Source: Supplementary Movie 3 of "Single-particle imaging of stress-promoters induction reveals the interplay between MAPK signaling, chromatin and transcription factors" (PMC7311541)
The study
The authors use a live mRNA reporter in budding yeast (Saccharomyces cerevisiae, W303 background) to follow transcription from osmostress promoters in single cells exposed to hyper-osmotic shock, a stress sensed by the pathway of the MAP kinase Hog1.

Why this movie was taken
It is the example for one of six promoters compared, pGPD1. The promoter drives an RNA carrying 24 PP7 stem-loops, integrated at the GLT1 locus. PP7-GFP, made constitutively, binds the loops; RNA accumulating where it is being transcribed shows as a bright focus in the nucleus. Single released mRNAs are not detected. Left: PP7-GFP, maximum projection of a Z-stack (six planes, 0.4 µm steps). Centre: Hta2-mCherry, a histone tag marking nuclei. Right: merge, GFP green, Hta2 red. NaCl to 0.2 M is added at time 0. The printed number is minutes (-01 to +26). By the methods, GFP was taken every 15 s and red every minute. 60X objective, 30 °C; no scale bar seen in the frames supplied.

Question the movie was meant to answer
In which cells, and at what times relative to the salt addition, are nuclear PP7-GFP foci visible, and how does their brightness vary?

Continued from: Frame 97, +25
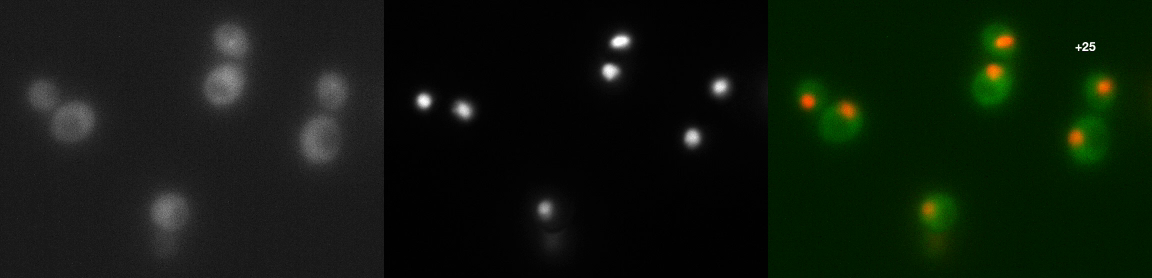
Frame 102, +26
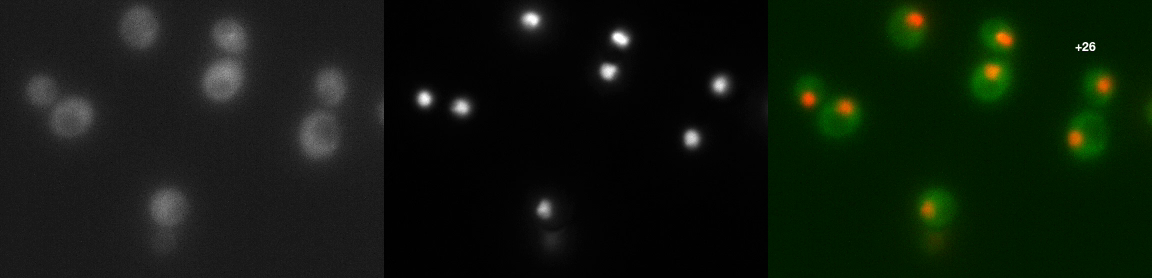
The pGPD1 response has returned to a low level close to the patchy activity seen before salt. The top pair's upper cell keeps a weak PP7-GFP focus at its nucleus to the end, so occasional initiation continues there. The right pair's smaller cell shows a small spot for a few images at +25 that is gone by +26, which could be one brief basal initiation event or noise. No other lost site convincingly returns. Overall, the promoter went from basal activity in about half of the cells to all seven well-focused cells by about +05, weakened from about +08 and then switched off cell by cell from about +10. The cells regained their starting size over the same period. This transient fits osmotic adaptation, although neither Hog1 nor glycerol is measured.

A loose cell has drifted in beside the top pair, too suddenly to be a new daughter. It shows diffuse PP7-GFP and no convincing focus, but its earlier response is unknown, so it is not evidence of a non-responder. Its nucleus seems to shift toward the cell edge only because the cell moved while Hta2 was not refreshed.

The left pair's larger nucleus is rounder again, but the top pair's upper nucleus stays elongated and has tilted, so its elongation is not simply movement during one image.

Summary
Yeast facing high salt makes more glycerol to regain water, and GPD1 helps supply it. In other work, salt activates Hog1, which brings RNA polymerase II to promoters such as pGPD1. Here each nuclear PP7-GFP focus reports RNA gathered at the reporter gene, so its brightness reflects the balance between new transcripts and release of finished ones. Before salt, pGPD1 was already active in four of the seven well-focused cells. At +00 all seven shrank by about 8% in radius within 15 seconds. The large right-hand cell switched on at about +01, the top pair, the bottom cell and the right pair's smaller cell rose through +02, and all seven had foci by +05. Output peaked at about +04 to +07 and eased to roughly three-quarters to nine-tenths of that by +10 in most cells, probably because initiation slowed. It then fell cell by cell: the left pair from about +10, the large right-hand cell by +16 and its smaller partner by +21, while the top pair's upper cell kept a weak site. The cells regained 98% of their starting radius by +10 and all of it by about +14, so the promoter declined as water balance returned. This fits osmotic adaptation, although neither Hog1 nor glycerol was measured here.

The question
The movie answers this clearly for presence and approximate timing, but only partly for brightness. At -01, foci are clear in the left pair's larger cell and the top pair's upper cell, weaker in the left pair's smaller cell and faint in the bottom cell. By +05 all seven well-focused cells have one. The blurred cell beneath the bottom cell also gains one at about +02, intermittent until about +13. At +12 the left pair and the bottom cell are faint; the left pair's larger cell keeps a weak site to about +17. At +19 the right pair's smaller cell and, more weakly, the top pair's upper cell remain. At +26 only the top pair's upper cell has a weak site, near its level before salt relative to diffuse PP7-GFP. Brightness flickers between images, and both right-pair cells rise again at about +13. Diffuse PP7-GFP falls by nearly half after +00, through bleaching or dilution, so raw brightness exaggerates the late decline; focus drift, especially in the bottom cell, adds uncertainty. The late arrival cannot be scored. In the paper's pSTL1 movie, by contrast, most cells have no focus before salt and gain one only from about +03 to +10, so basal activity and fast onset distinguish pGPD1 here, in few cells.

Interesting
First, the right pair's two cells, probably sisters just separating, differ: one is early and off by +16, the other falls to a low at about +11 to +12 and regains a distinct site from +13 to +20. Chance at the promoter or unequal Hog1 activity could explain this. The difference is clear, the cause unknown; imaging a Hog1 localisation reporter with PP7 in many sister pairs would separate them.

Second, pGPD1 appears to switch on during late anaphase, while an Hta2 strand still joins the right pair's nuclei. Segregating chromosomes may therefore remain inducible. I am fairly confident of the overlap, although Hta2 is refreshed less often. Salting synchronised cells carrying a spindle marker would test it; unsalted controls would show whether the lingering chromatin tails are stress-related.

Third, many foci lie at the nuclear edge. In other work Hog1 helps keep the STL1 gene at the nuclear periphery during salt stress (PMC3682539), so an active pGPD1 gene might also associate with nuclear pores, but GLT1's usual position could explain this. Confidence is low in maximum projections; three-dimensional imaging with a pore marker and a tagged, uninduced locus would test it.

